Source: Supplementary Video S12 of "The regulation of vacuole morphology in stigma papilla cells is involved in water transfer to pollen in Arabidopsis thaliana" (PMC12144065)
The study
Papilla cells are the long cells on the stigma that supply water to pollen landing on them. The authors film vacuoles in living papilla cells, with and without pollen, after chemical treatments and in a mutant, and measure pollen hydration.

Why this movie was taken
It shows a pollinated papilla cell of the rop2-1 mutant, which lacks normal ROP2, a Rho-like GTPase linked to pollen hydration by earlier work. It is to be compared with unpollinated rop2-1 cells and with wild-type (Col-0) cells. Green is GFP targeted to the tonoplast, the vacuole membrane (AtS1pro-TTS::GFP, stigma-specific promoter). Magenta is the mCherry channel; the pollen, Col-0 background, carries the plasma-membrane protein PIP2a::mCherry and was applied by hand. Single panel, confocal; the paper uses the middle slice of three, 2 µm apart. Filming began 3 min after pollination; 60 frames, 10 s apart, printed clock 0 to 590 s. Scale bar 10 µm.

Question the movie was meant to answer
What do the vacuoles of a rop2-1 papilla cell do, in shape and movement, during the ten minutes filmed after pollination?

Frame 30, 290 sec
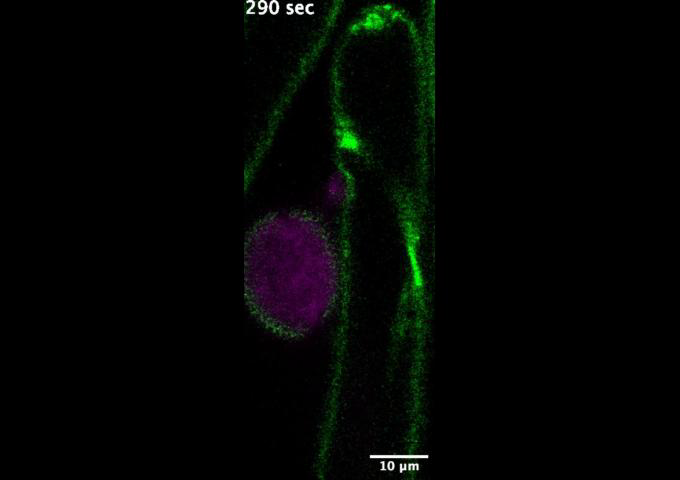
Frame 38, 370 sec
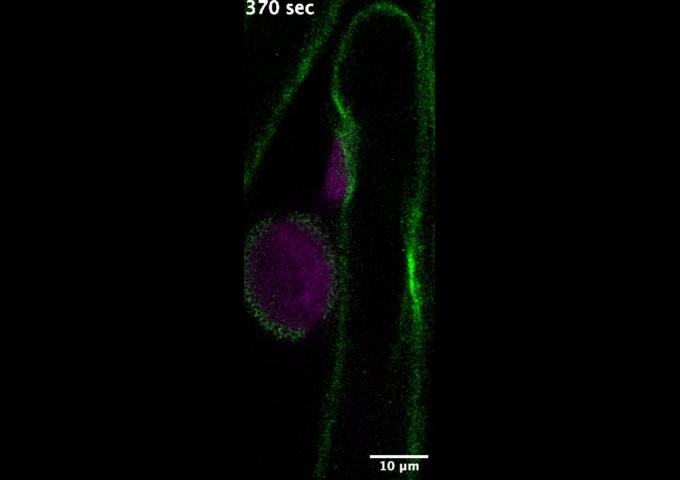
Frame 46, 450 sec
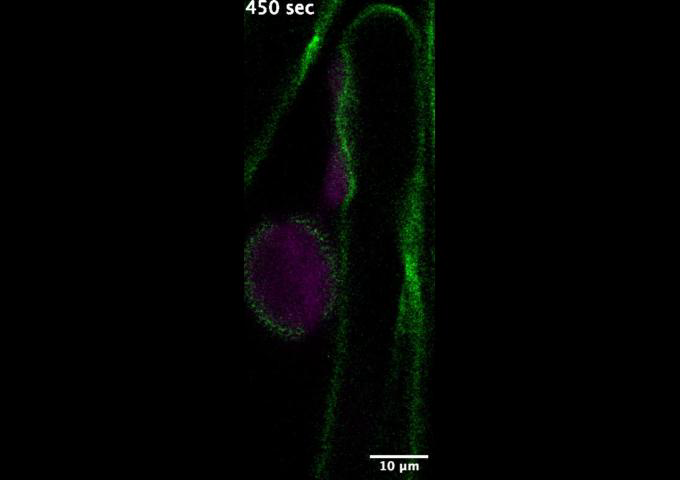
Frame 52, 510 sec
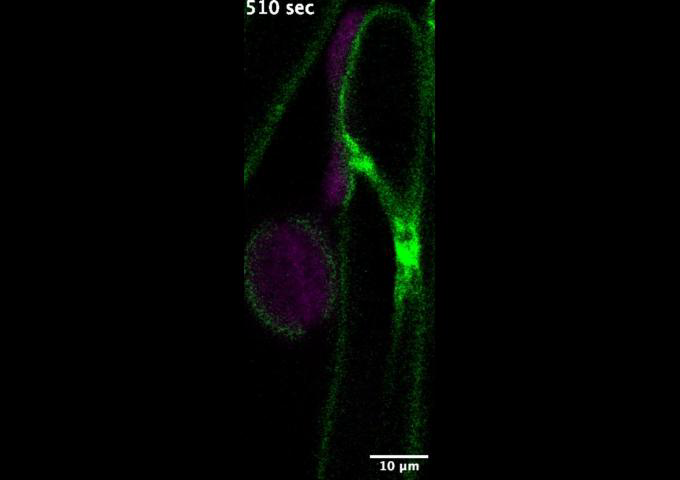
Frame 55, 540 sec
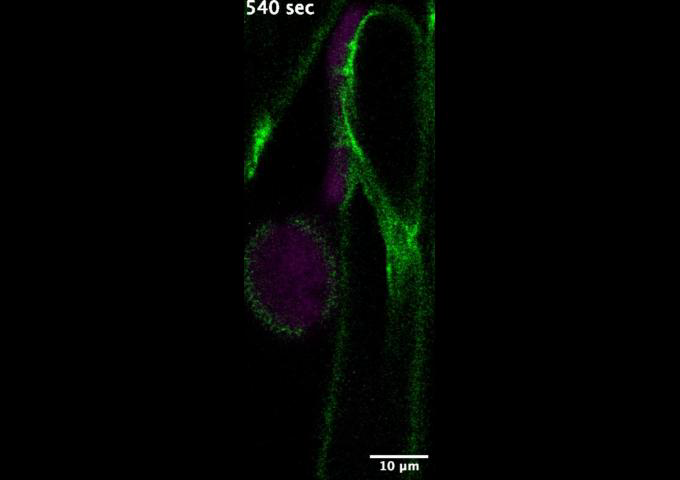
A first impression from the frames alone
The pollen tube grows toward the papilla tip, away from the style. Seen: a PIP2a-mCherry body appears at the grain's tipward edge at 260-280 s, lengthens along the flank and reaches the shoulder of the dome by about 500 s, while its base stays near the grain. Known: tubes on wild-type Arabidopsis papillae mostly head for the base, and wrong-way or coiled growth has been linked to altered wall mechanics in katanin mutants (PMC7462616). Inference: ROP2 might affect tube guidance through the papilla's actin, microtubules or wall. The simpler explanation is that this tube emerged tipward and will cross the dome before descending. It is one tube, so the link to the mutation is only a hypothesis.

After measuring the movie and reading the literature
A pollen tube grows toward the papilla tip
In the one rop2-1 stigma cell filmed with pollen, one wild-type pollen tube ran about 30 µm toward the cell's tip instead of down toward the style; with no matched normal cell this cannot be tied to the mutation, and published modelling expects some tubes to start this way.

First, what is missing: a link to ROP2 needs first growth direction scored in many tubes at matched landing height on rop2-1 and Col-0 papillae. The files give one tube on one rop2-1 papilla and no matched Col-0 tube, so the cause cannot be tested.

What is seen is clear. A pollen tube must reach the base of a papilla to enter the style; this one starts the other way. A magenta body appears beside the grain's tipward edge at 260-280 s, about 7.3 min after pollination, and extends along the flank to the dome shoulder by about 500 s. Half-maximum arrival gives about 29 µm in 210 s, mean 7.9 µm/min, while its base stays still. The opposite flank does not change, and tonoplast leakage is only about 12% of green. Sampled drift of neighbouring cell edges was at most 0.5 µm, whereas the grain slid 5-6 µm toward the base. The same flank measurement on the Col-0 movie S2 stays flat, as no tube forms there by 590 s; S2 therefore says nothing about direction.

Two results count against a simple reading. A dim stretch of 2-4 µm separates grain from tube base, so origin from this grain is inferred. And the katanin paper states that wild-type wall mechanics prevent upward growth, with rare upward tubes on ktn1-5, so a tipward start may be unusual.

I still favour ordinary variation in emergence site. A published model treats first direction as unbiased and wild-type guidance as symmetric toward base or pole; poleward tubes cross the head and descend with about half a turn. About 30% of tubes on young Col-0 stigmas make a half-turn, though how many cross the pole was not stated in what I read. This tube runs axially without coiling and dents the papilla's tonoplast inward by about 1.4 µm, unlike typical ktn1-5 tubes. The film ends with the front at the image edge, so crossing or blockage was not seen.

The front is faster, and emergence earlier, than the 2.41 µm/min and about 20 min reported elsewhere. This is not a safe mutant effect: Fig. S2e shows a tube out by 7 min of clock time on a wortmannin-treated Col-0 papilla, advancing roughly 5 µm/min by eye, though that is not a matched control.

The source paper prints this tube in Fig. 5b but does not mark or discuss it; the supplementary legends do not mention it either. The nearest known result is PMC7462616. What remains new is one live record on a rop2-1 papilla: real, unremarked and probably ordinary.

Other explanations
1. Loss of stigmatic ROP2 alters guidance through wall or microtubules (about 6%). For: the direction; a front faster than the published 2.41 µm/min, as tubes are about 1.8 times faster on ktn1-5; emergence at about 7 min against about 20 min. Against: n = 1, no matched control; axial, not coiled; the tonoplast is dented inward, while ktn1-5 tubes deform mostly the outer wall, though outward bulging was not measurable here. A tube in Fig. S2e (Col-0 papilla, 10 µM wortmannin) is out by 7 min of clock time and advances roughly 5 µm/min by eye. That weakens speed as a mutant sign, but that papilla was drug-treated and the grain sat above the tip.
2. Aged stigma with faster, less directed tubes (about 4%). For: flower stage is not given in the passages read, only 'fully elongated papilla cells' from emasculated buds. Against: no coiling.
3. Tube from another grain or plane (about 5%). For: the dim 2-4 µm gap. Against: it starts beside this grain's tipward edge, faint signal continues across the gap, its base is fixed, and no other grain is in view.
4. Cross-talk, drift or display artefact (under 1%). Against: checks.

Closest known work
Nearest: PMC7462616 (opened by passage): wild-type tubes on ktn1-5 papillae coil and in rare cases grow upward and seem blocked at the tip. Same: upward growth of a Col-0 tube on a mutant papilla. Differs: another gene, strong coiling, path scored by SEM at fixed time.
PMC12148235 (opened): model in which poleward tubes cross the head and descend with about half a turn. Same: geometry. Differs: simulation.
PMC7210763 (opened by passage): live imaging, germination about 20 min, 2.41 µm/min. Differs: slower and later; no rop2.
PMC7462601 (opened): commentary on the katanin paper.
Not opened: PMC13081707 and PMC10514924 (search entries), on FERONIA, actin or ROS in hydration.
Left as new: only a live record of one tipward tube on a rop2-1 papilla.

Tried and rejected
- A fixed-threshold front tracker stalled where the tube is dim and gave inconsistent, partly negative speeds; replaced by half-maximum arrival per row.
- S2 objects first put down to tonoplast leakage: corrected. Leakage is only about 9% of green in S2, too little; they are a faint non-advancing haze next to a saturated grain, probably grain halo.
- Gap first given as 1-2 µm: corrected to about 2-4 µm.
- Fast, early growth as a rop2-1 effect: not claimed (Fig. S2e, a check, by eye).
- Drift as the cause: rejected.
- Seven searches returned no rop2 tube-path study; one on FERONIA and ROP2 gave hydration papers.

